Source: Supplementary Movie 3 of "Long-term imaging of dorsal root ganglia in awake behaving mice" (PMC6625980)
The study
The authors fix a metal mount to the mouse spine and implant a small glass window over the fourth lumbar (L4) dorsal root ganglion (DRG), which holds the cell bodies of sensory neurons. They then image these cells by two-photon microscopy in awake mice and study their activity at rest and after noxious stimuli.

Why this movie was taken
It belongs to an experiment in which mice had saline injected under the skin of the hind paw sole on day 1, on the same side as the window, and formalin on day 2. The labels here read "Day 1: Pre-injection" and "Day 1: Post-injection", so this is the saline day. The mouse is awake with its vertebrae restrained. Sensory neurons express the calcium sensor GCaMP6s (Thy1-GCaMP6s), shown in grey and brighter when calcium rises. Single panel; about 1.3-1.7 frames per second; printed clock 00:00 to 03:47, apparently minutes:seconds although marked "sec". Injections lasted 20 s. Scale bar 50 µm.

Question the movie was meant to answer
How does calcium in individual DRG neurons behave before and after a saline injection into the paw?

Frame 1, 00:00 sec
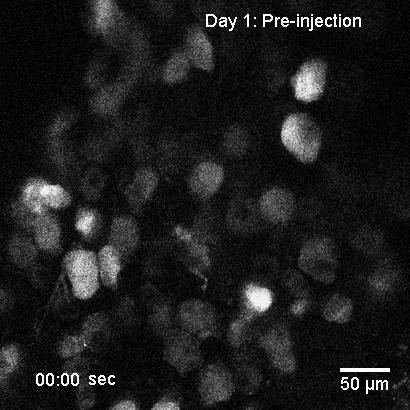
These are the cell bodies of primary sensory neurons in the L4 dorsal root ganglion of an awake mouse. Each neuron has a single axon that splits, one branch running to the periphery, for many L4 cells the hind limb and paw, and the other to the spinal cord. Spikes started at a skin ending travel along this axon and can also invade the soma, where voltage-gated channels let calcium in. GCaMP6s then brightens, and decays over a second or more, so the soma reports bursts better than single spikes. Satellite glia and Schwann cells surround the neurons but carry no label, and probably account for part of the dark space between them.

The somata here range from roughly 20 to 40 µm across, suggesting a mixture of small, often nociceptive, neurons and larger ones. Thin processes beside one large neuron are probably axons.

Before injection, most labelled neurons are dim and a few are bright, including one very bright small-to-medium cell. A single frame cannot say whether those cells are firing, since Thy1-driven sensor level and depth also set brightness; only change over time will. The test is whether paw saline, with its needle prick and skin stretch, recruits neurons above this resting state.

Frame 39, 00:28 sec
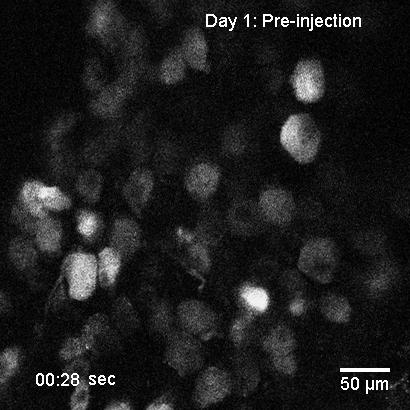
Before injection most sensory neuron somata hold a steady GCaMP6s level from 0 to 28 s, but a few cells are already active. A thin, kinked fibre near a dim pair of somata at the edge of the field lights up at 9 and again at 19 s. Each time it rises about fourfold within one frame (0.76 s) and fades in place over 3 to 4 s, while the somata beside it hold steady. This fits an axon carrying a brief spike burst, though its soma cannot be identified.

A small nucleated neuron at the margin of the field, about 120 µm from the large neuron with the thin processes, brightens at 2 to 3 s and stays bright apart from a dip at 15 to 17 s, so it probably fires in long trains. A small neuron beyond the brightest cell nearly doubles its signal at 17 s and rises again at 26 s, and a very dim ring-shaped neuron beside the large cell flickers at 6, 17 and 25 s. Small tissue movements at 6 and 17 s make these slower changes less certain; touch or posture could drive them.

The brightest neuron stays bright throughout, which suggests high sensor expression or steady calcium. Sparse activity fits other work: in anaesthetised mice about 5% of DRG neurons fluctuate without a stimulus (PMC5898788).

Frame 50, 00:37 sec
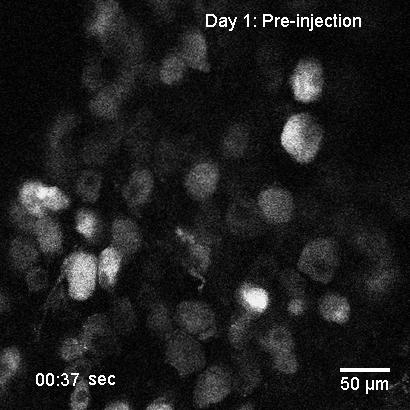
Two small sensory neurons brighten together just before the injection. The ring-shaped neuron, about 20 to 25 µm across, is faint at 33 s, climbs over about two seconds to roughly twice that level at 36 s and is fading at 37 s. The small neuron beyond the brightest cell rises over the same seconds and is still raised at 37 s. The ring fits calcium rising in the cytoplasm, since GCaMP6s is largely kept out of the nucleus, with channels admitting calcium that pumps and buffers then clear.

Both cells also rose together at about 17 and 25 s, so a shared trigger such as a limb or posture movement is plausible. The climb is slow for a single burst and a small focus shift may contribute, but the ring cell's close neighbours hold steady. The kinked fibre is silent in this interval, whereas the margin neuron stays bright. Most neurons remain quiet, so rest here means sparse rather than absent activity.

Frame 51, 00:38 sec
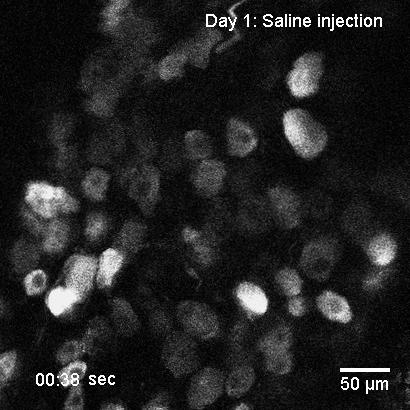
Several sensory neurons probably fire as the saline injection begins. The strongest candidate is a soma about 30 µm long, tucked against the end of the large neuron with the thin processes: almost undetectable at 37 s, it saturates the signal at 38 s. The small ring-shaped neuron next to it brightens about fourfold around a darker nucleus. A neuron between the centre of the field and the bright pair, one at the far edge, the small neuron beyond the brightest cell, a faint soma above the central neurons and a nucleated neuron touching the margin neuron also brighten in the same frame. Needle entry and skin stretch probably drive spikes in mechanosensitive and nociceptive endings, opening voltage-gated calcium channels in the soma. Isotonic saline itself should be a weak chemical stimulus.

The mouse probably also moves, since somata shift by up to 9 µm and look skewed. The kinked fibre lights up again, so its axon may be firing with the movement or the needle. Some cells may have moved into focus rather than gained calcium. Many neurons remain dim, so any recruitment is selective; a decay in place would support real calcium transients.

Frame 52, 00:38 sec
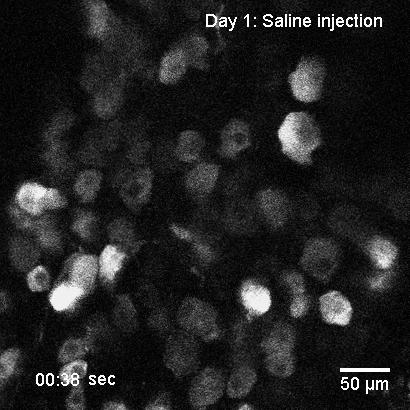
The sensory neurons that lit up at injection still hold high calcium less than a second later, and the small neuron beyond the brightest cell rises a little further. The soma against the large neuron stays saturated, and the small ring-shaped neuron stays bright around its darker nucleus. Both keep their signal while shifting together with their neighbours, which favours real calcium entry over cells merely sliding into focus. Slow GCaMP6s decay alone could bridge this gap, so continued firing cannot be told from the tail of one burst. The neuron between the centre of the field and the bright pair is already dimming.

The ganglion is still being displaced, probably by the mouse bracing or withdrawing: somata shift by different amounts, as expected if tissue moves during the scan, and one large bright neuron shows a darker, probably nuclear, region, suggesting a slightly different optical section. The kinked fibre is already fading, much as it did within a frame or two at 9 and 19 s in stiller tissue, so a brief axonal burst remains the likelier reading. Many neurons remain dim, so the response still looks selective.

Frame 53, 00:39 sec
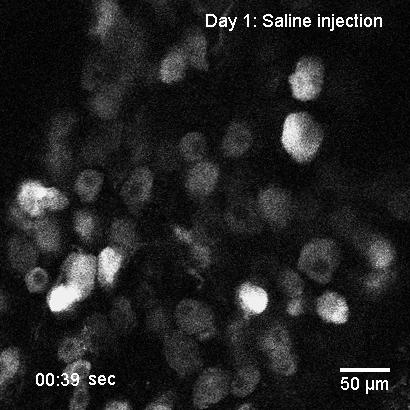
The injection response is starting to diverge between neurons. The small ring-shaped neuron loses about a third of its signal in one frame, yet its ring and dark nucleus stay in view, so falling calcium explains this better than the cell leaving focus. The far-edge neuron dims almost as fast. Both probably fired a short burst at needle entry and then slowed or stopped, leaving pumps and buffers to clear the calcium. The small neuron beyond the brightest cell and the soma above the central neurons barely decline. The soma against the large neuron remains saturated, and the bright neuron on the other side of that large cell also holds its signal. These cells may still be firing, as slowly adapting endings would under continued skin stretch, or had a larger calcium load; saturation would hide an early decline.

The lower neuron of the bright pair is now somewhat brighter than before the injection, a possible later-peaking response. The ganglion is still shifting, and nuclei disappear from some somata and appear in others, so this small gain is less certain than the fading of the ring cell.

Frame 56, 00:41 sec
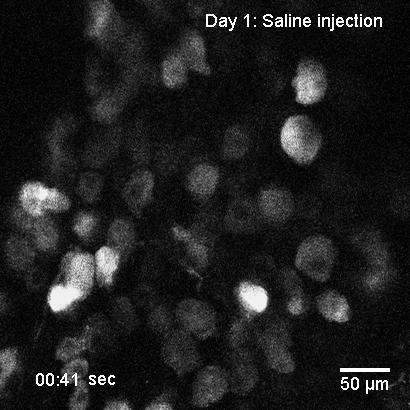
Many of the neurons recruited at injection onset are now returning toward rest, although the saline is still going in, as the 20 s injection began about 3 s ago. The small ring-shaped neuron fades stepwise from 39 s to near invisibility by 41 s, and the neuron between the centre of the field and the bright pair also dims in place. The far-edge neuron loses about a quarter to a third of its signal in each frame, the smooth decline expected of GCaMP6s rather than of a cell slipping out of focus. These cells probably have rapidly adapting endings that signalled needle entry rather than continuing stretch.

Other neurons clear more slowly. The small neuron beyond the brightest cell has lost only about half its rise. The nucleated neuron touching the margin neuron dims but stays well above rest. The lower neuron of the bright pair falls back after its brief gain. Such cell-by-cell differences argue against one shared focus change.

The soma against the large neuron stays saturated. Continued firing under tissue distension is plausible, but a large calcium load clearing slowly could look the same. No new neuron is clearly recruited.

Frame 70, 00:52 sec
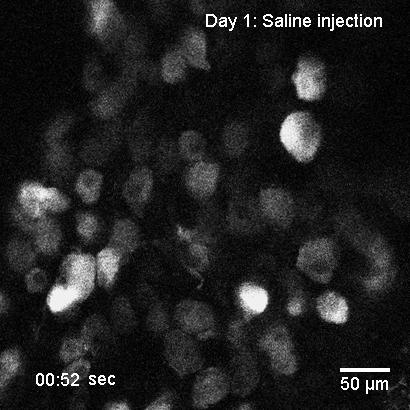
A second group of sensory neurons fires late in the injection, about 14 s after it began. At 52 s the small neuron beyond the brightest cell returns to its injection-onset peak within one frame. In the same frame the far-edge neuron doubles, a soma above the central neurons emerges from near invisibility, and the neuron near the clustered pair and the lower neuron of the bright pair gain signal. The small ring-shaped neuron rises only slightly. Most of these cells also responded at 38 s, and several flickered weakly at 48 s with a tissue movement, so a shared trigger such as rising tissue pressure or a limb movement is likely. The kinked fibre fires about 1.5 s earlier, at 51 s. The ganglion moves only slightly at 52 s, so focus change is a weaker explanation.

Two neighbouring cells at the margin behave differently. The nucleated neuron recruited at 38 s stays raised, even recovering at 43 to 47 s, and begins to fade only around 52 s. The margin neuron, bright since before the injection, falls silent at about 49 s.

The soma against the large neuron stays saturated throughout. Fourteen seconds is long for GCaMP6s decay after one short burst, so repeated or continued firing now looks likelier, though saturation hides its pattern.

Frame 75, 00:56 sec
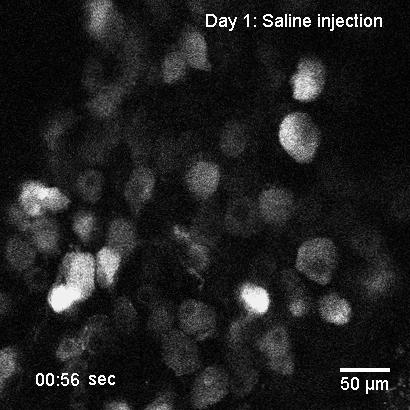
The late group of sensory neurons is clearing its calcium while the injection is still nominally under way, each cell at its own pace. The small neuron beyond the brightest cell stays near its peak until about 55 s and then fades in place. The far-edge neuron and the soma above the central neurons lose most of their gain by 54 to 55 s. The neuron near the clustered pair holds on until about 55 s, leaving a faint ring around its nucleus. The lower neuron of the bright pair also declines steadily. A single focus shift would make all of them fade together, so these different decays support real calcium transients, with some cells probably firing for longer than others.

The nucleated neuron touching the margin neuron returns to rest by 56 s, ending a response that lasted roughly as long as the fluid was flowing, as a slowly adapting stretch-sensitive afferent might. The margin neuron remains silent.

The soma against the large neuron stays saturated about 18 s after onset, so it probably keeps firing or clears calcium unusually slowly. No new neuron is clearly recruited, suggesting the late trigger was brief.

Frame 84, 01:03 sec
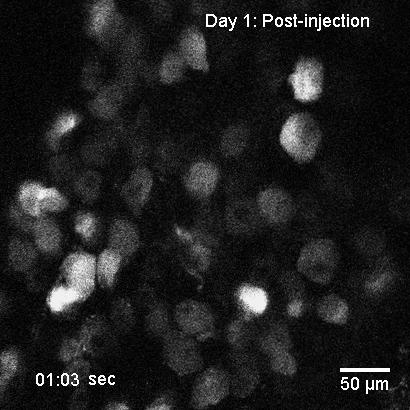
With saline delivery over, most injection-driven activity keeps subsiding, but one sensory neuron is newly recruited. A dim soma at the edge of the group, beyond the clustered pair, stays at its resting level until 59 s, begins to rise at 60 s and climbs over the next seconds to about four times rest by 63 s, while close neighbours barely change. That favours calcium entry over a focus shift, and the gradual climb suggests a train of spikes rather than one short burst. Needle withdrawal, skin recoil or a paw movement could have triggered it, or it may be spontaneous. Only one end is bright, so the optical section may graze this cell or catch a second one overlapping it.

The margin neuron fires again briefly, from 57 to 60 s, then falls silent. The small ring-shaped neuron flickers at 58 to 59 s, perhaps from a few spikes. The small neuron beyond the brightest cell keeps dimming in place, as does the neuron on the other side of the large cell. The soma against that cell stays saturated about 25 s after onset, with no clear fall yet.

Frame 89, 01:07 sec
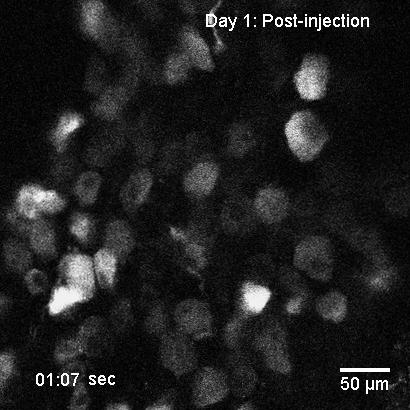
Some sensory neurons remain active about 10 s after delivery should have ended. The neuron that began to brighten at 60 s climbs to a plateau by 64 to 65 s and holds it through 67 s, beyond what one brief burst would usually give, so a sustained spike train is likely. The small neuron beyond the brightest cell stays low, with no strong second burst.

The small ring-shaped neuron flickers at 65 s and is clearest at 67 s, and a nucleated neuron near the clustered pair rises with it. The kinked fibre also fires abruptly at 67 s. The ganglion moves in the same frame, with somata skewed by about 5 µm, so the mouse has probably shifted posture or moved a limb, which could itself excite movement-sensitive afferents. A depth shift may add to the ring cell's gain, but the fibre's sudden rise repeats what it did in still tissue at 9 and 19 s.

The soma against the large neuron remains saturated, distorted only by the motion.

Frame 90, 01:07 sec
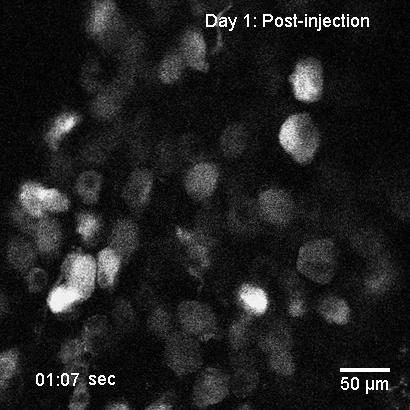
The ganglion is still settling over this fraction of a second, probably because the awake mouse is shifting posture or moving a limb. Somata in the upper part of the scan slide one way by several micrometres while many lower ones slide the other, as expected if the tissue moves while the image is scanned line by line.

Two cells keep their own time course through this motion. The kinked fibre is already fading from its peak, as after its earlier bursts, and the margin neuron brightens again after several seconds of silence. The neuron recruited at 60 s holds its plateau.

The soma against the large neuron is still saturated about 29 s after injection onset, and its outline is rounder again, so its distortion came from motion. Continued firing or slow calcium clearance remains possible.

The lower neuron of the bright pair looks split into a brighter and a dimmer half, as it has at rest. Calcium would probably not hold so sharp a border across one cytoplasm, so an off-centre nucleus or two overlapping cells is likelier than local calcium entry. The small ring-shaped neuron is slightly weaker, which is hard to interpret during this motion.

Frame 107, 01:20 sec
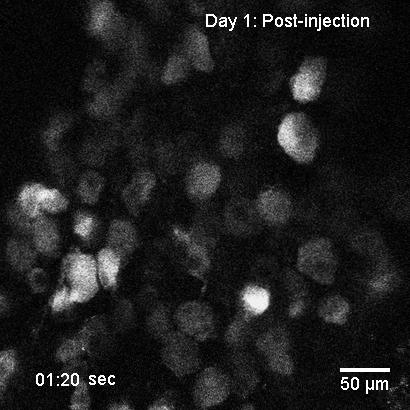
Two neurons with prolonged injection-related signals are now clearing their calcium. The soma against the large neuron, saturated since 38 s, starts to slip at about 72 s and loses roughly 40% of its signal by 80 s, some 42 s after injection onset. Its large neighbour stays bright, so this is probably a real fall in calcium. Firing probably outlasted saline delivery, perhaps driven by lingering tissue distension, before slowing. Saturation hides when the decline began.

The edge neuron holds its plateau to 70 s, falls to about half by 72 s and is back at rest by 75 to 76 s. That fits a roughly 10 s episode of repeated spikes ending, followed by calcium removal.

The kinked fibre fires again at 77 s with no obvious tissue movement, so its bursts do not depend on motion of the ganglion. The margin neuron stays bright from 68 s onward. The small ring-shaped neuron is faint from 72 to 78 s and returns weakly at 80 s, as the neuron near the clustered pair also gains signal; the tissue moves slightly then, so this change is ambiguous. The rest of the ganglion stays near its earlier level, with no convincing new recruitment.

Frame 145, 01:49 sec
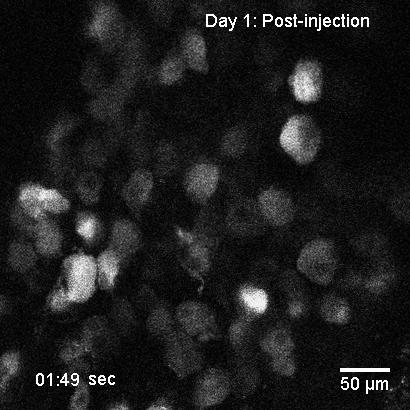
The soma against the large neuron does not simply decay: its sensory neuron probably fires repeated bursts as its calcium steps down toward rest. Its signal drops to about 83 s, more than doubles by 88 s, approaching saturation again, and then falls through smaller rebounds at 92 and 95 to 97 s to near rest by 103 to 105 s. At 107 s it jumps to about three times that level and is still moderately bright at 109 s. The large neuron beside it barely changes, and the rebounds rise within one or two frames, so one focus shift does not easily explain them. The fall I reported at 80 s was therefore not the end of its activity. Late firing could reflect lingering fluid, a paw movement or spontaneous activity.

The small neuron beyond the brightest cell rises at 102 to 104 s together with the ring-shaped neuron and the neuron near the clustered pair, then decays over several seconds, probably another shared burst. The kinked fibre fires at 99 s. The margin neuron stays bright except for a short pause at 106 to 107 s. Most others hold steady, so saline causes no widespread sustained response.

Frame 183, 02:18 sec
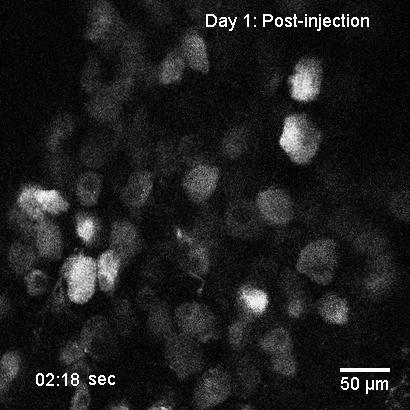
The sensory neuron whose soma lies against the large cell is now intermittently active, probably firing short bursts up to about 97 s after the injection began. Its calcium decays from 109 s to rest by 114 s, doubles within one frame at 119 s, fades by 123 s, and rises again at 134 s with a second step at 135 s before returning to rest by 139 s. Each fall takes a few seconds, as GCaMP6s should after a brief burst, while the adjoining large neuron holds steady. Fluid, paw movement or intrinsic excitability could drive the bursts.

The small ring-shaped neuron brightens at 116 and 118 s and again at 137 to 138 s, each time with the neuron near the clustered pair, the soma above the central neurons and the small neuron beyond the brightest cell. These cells rise together but fade at different rates, and other somata do not dim in exchange, so shared input, perhaps from small movements, explains this better than depth shifts alone. The soma against the large cell does not follow their pattern. The kinked fibre fires at 131 s. The margin neuron pauses at 116 to 122 s and 130 to 135 s. Most other neurons stay near their earlier levels.

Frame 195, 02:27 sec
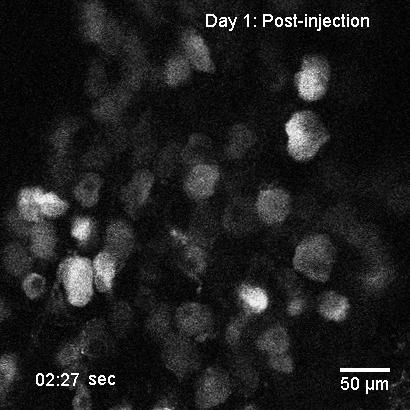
A small set of sensory neurons is active again about 100 to 110 s after injection began, although most of the ganglion is quiet. At 142 to 144 s the small ring-shaped neuron nearly triples its signal and the small neuron beyond the brightest cell gains more than half, with smaller rises near the clustered pair and above the central neurons. At 147 s the ring cell and the soma above the central neurons brighten again. These are the cells that rose together at 52, 116 and 137 s. The margin neuron pauses from 143 to 146 s. The soma against the large neuron stays at rest, so its firing has paused or become too sparse to raise somatic calcium much. The dim majority stays near rest.

The ganglion moves at 147 s, probably as the mouse shifts posture: the bright pair slides one way while neurons around the large cell slide the other, and the lower cell of the pair gains a notch. Focus may therefore add to the rises at 147 s. The rises at 142 to 144 s come before this movement, so movement-related or other shared input to these afferents is the likelier explanation there.

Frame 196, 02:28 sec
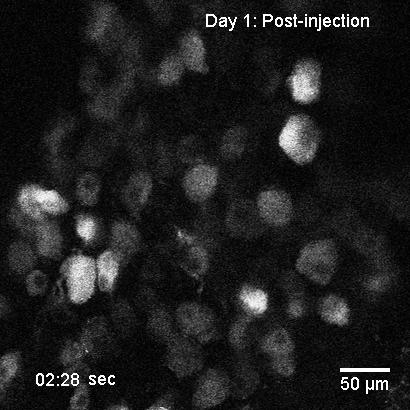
The sensory neurons show no convincing new burst about 110 s after injection began, and what changes in this second is mainly the position of the ganglion, probably because the mouse is still adjusting its posture. The bright pair moves about 7 µm one way while the neurons around the large cell move a few micrometres the other, yet the pair, the large neuron and the very bright small-to-medium cell keep their signals.

The lower neuron of the pair loses its notch and again looks split into a bright and a dim half. Such a quick return with movement fits a shifting optical section, through an off-centre nucleus or overlapping cells, better than local calcium entry. The small ring-shaped neuron and the faint soma above the central neurons both weaken by about a fifth to a third, a pace that would suit calcium clearing after their shared rise at 147 s. The thin processes beside the large cell become clearer at the same time, so a change of section cannot be excluded. No soma bordering the large cell clearly brightens, consistent with the pause in late firing.

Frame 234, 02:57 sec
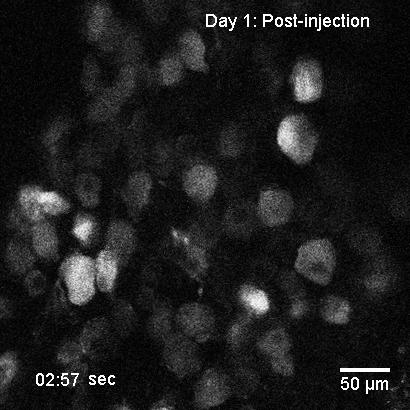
Most L4 sensory neurons stay near rest from about 110 to 140 s after saline onset, with activity confined to a few cells. The soma against the large neuron fires one more brief burst at 154 s: it doubles within a frame and is back at rest by 157 s, so the pause in its late firing was temporary. The small ring-shaped neuron, the neuron near the clustered pair and the small neuron beyond the brightest cell rise weakly together at 159 s and, for the ring and the last cell, more clearly at 166 to 167 s. The kinked fibre fires at 175 s, as abruptly as before the injection. The margin neuron is silent at 155 to 162 s, bright to 171 s and then silent again.

The large neuron and the very bright small-to-medium cell keep their signal, as they did before injection, which fits high sensor expression or steady calcium better than a response to saline. One larger neuron across the ganglion has brightened slowly since about 145 s, which could be low-rate firing or drift of the optical section.

The lower neuron of the bright pair keeps its bright and dim halves for 30 s, too long for local calcium entry and likelier an off-centre nucleus or two overlapping cells.

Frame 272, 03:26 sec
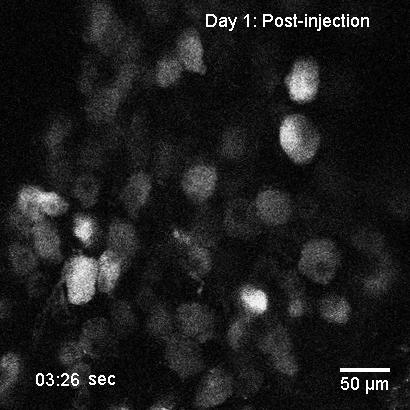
The L4 sensory neurons remain mostly near rest from about 140 to 170 s after saline onset, apart from a few recurrently active cells. The soma against the large neuron more than doubles its signal at 191 s, is near rest by 196 s, and fires a second, slightly smaller burst at 197 s that is cleared by about 200 s. Both rise within a frame or two and fade over 3 to 5 s in place, the shape of its earlier bursts. The small ring-shaped neuron and the small neuron beyond the brightest cell rise together at about 183 and 193 s and again near 204 s. They do so without the soma against the large neuron at 183 and 204 s, so the two kinds of activity appear independent. The margin neuron, silent since 171 s, fires briefly at 197 to 200 s.

The neuron on the other side of the large cell looks dimmer and mottled at 206 s, while a larger neuron across the ganglion shows a darker nuclear centre. A changed optical section is therefore likelier than falling calcium. The brightest cell and the dim majority hold steady, with no sign of a delayed, widespread response to saline.

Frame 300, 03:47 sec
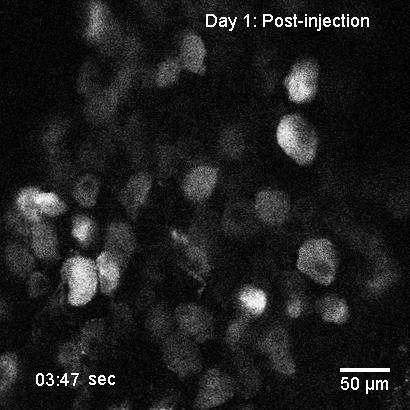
The L4 sensory neurons are still mostly at rest about 190 s after saline onset, but a few remain active. The small neuron beyond the brightest cell more than doubles its signal from 216 to 220 s and then fades over several seconds. The small ring-shaped neuron climbs stepwise over the same time, peaks at 220 s and fades within about 3 s, with smaller rises near the clustered pair and above the central neurons. This is the same set of cells that has risen together since before the injection. Small tissue movements at 216 to 219 s suggest a stirring mouse, so movement-related input is plausible, with focus perhaps adding to it. The kinked fibre fires at 214 s, and the margin neuron for about a second at 218 s.

One large neuron across the ganglion may be slowly gaining calcium. Its cytoplasm brightens from about 213 s and is brightest at 220 to 227 s, while its central neighbours barely change. Low-rate firing could cause this, but its nucleus is now sharper and off-centre and its outline more angular, so a drifting optical section is at least as likely.

The intermittently active soma shows no new burst. Saline therefore leaves a brief, selective response with sparse late activity, and no widespread sustained firing.

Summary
Sensory neurons in the L4 ganglion receive spikes from the hind limb along their axons. Spikes invading the soma open calcium channels, which GCaMP6s reports. Before injection (0 to 37 s) most somata held steady, but a kinked fibre fired at 9 and 19 s, a neuron at the margin was active for long spells, and a few small neurons flickered together. At 38 s, as injection began, at least seven neurons brightened together, probably driven by needle entry and skin stretch. Several faded within about 4 s, one stayed raised until about 52 s, and the soma against the large neuron stayed saturated until about 72 s. A second group, mostly the same cells, brightened at 52 s. An edge neuron was active from 60 to about 70 s. The persistent soma stepped down through repeated rebounds to near rest by 105 s, then fired brief bursts at 107, 119, 134, 154, 191 and 197 s. The fibre, the margin neuron and the flickering group stayed active to the end, much as before injection. Movement of the awake mouse sometimes shifted focus, making the weaker changes less certain.

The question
The movie answers this partly. Before injection, most neurons keep a stable calcium level, with sparse ongoing activity in a few cells and one fibre. Saline injection raises calcium in a small subset (38 to 39 s), mostly for a few seconds, with a second shared rise at 52 s, while one neuron responds for tens of seconds (38 to about 100 s) and another joins late (60 to 70 s). From about 110 s most of the ganglion is close to its resting state, apart from brief bursts in the persistent soma to 197 s and activity in cells that were already active beforehand. The movie cannot separate fluid from needle or handling effects, because there is no needle-only control. Motion and saturation also prevent reliable counts or amplitudes, and it shows one ganglion in one session.

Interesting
1. One soma stays saturated long after the roughly 20 s injection, then bursts until 197 s. In the formalin movie of the next day (Supplementary Movie 4), what looks like the same soma is quiet beforehand, saturates again at injection, falls by about 85 s and fires again at about 222 s. This favours an injection-sensitive, slowly adapting or hyperexcitable afferent over one damaged by the first needle. Needle-only trials and slow infusion would test what it senses.

2. The edge neuron first brightens at 60 s, about when delivery should have ended, climbs for about 5 s and is back at rest by 76 s. It may sense needle withdrawal, skin recoil or paw movement. Calcium entry is likely, the trigger uncertain. Synchronised paw video, and separating withdrawal from the end of flow, would help.

3. The ring-shaped neuron and several others, including the one beyond the brightest cell, rise together about twenty times, before and after saline, but fade at different rates, while unrelated somata stay flat. Shared afferent input, perhaps from small movements, is likelier than focus alone; I am moderately sure. Limb video and a calcium-insensitive reference marker would test this.

4. The large neuron touching the persistent soma shows no matching swings from 83 to 138 s. This suggests little cross-excitation between these neighbours, whereas cross-excitation in sensory ganglia is reported to increase after nerve injury (PMC4549732). Confidence is moderate, since high baseline brightness could hide small rises. Electrophysiology, or repeat imaging after nerve injury, could test it.

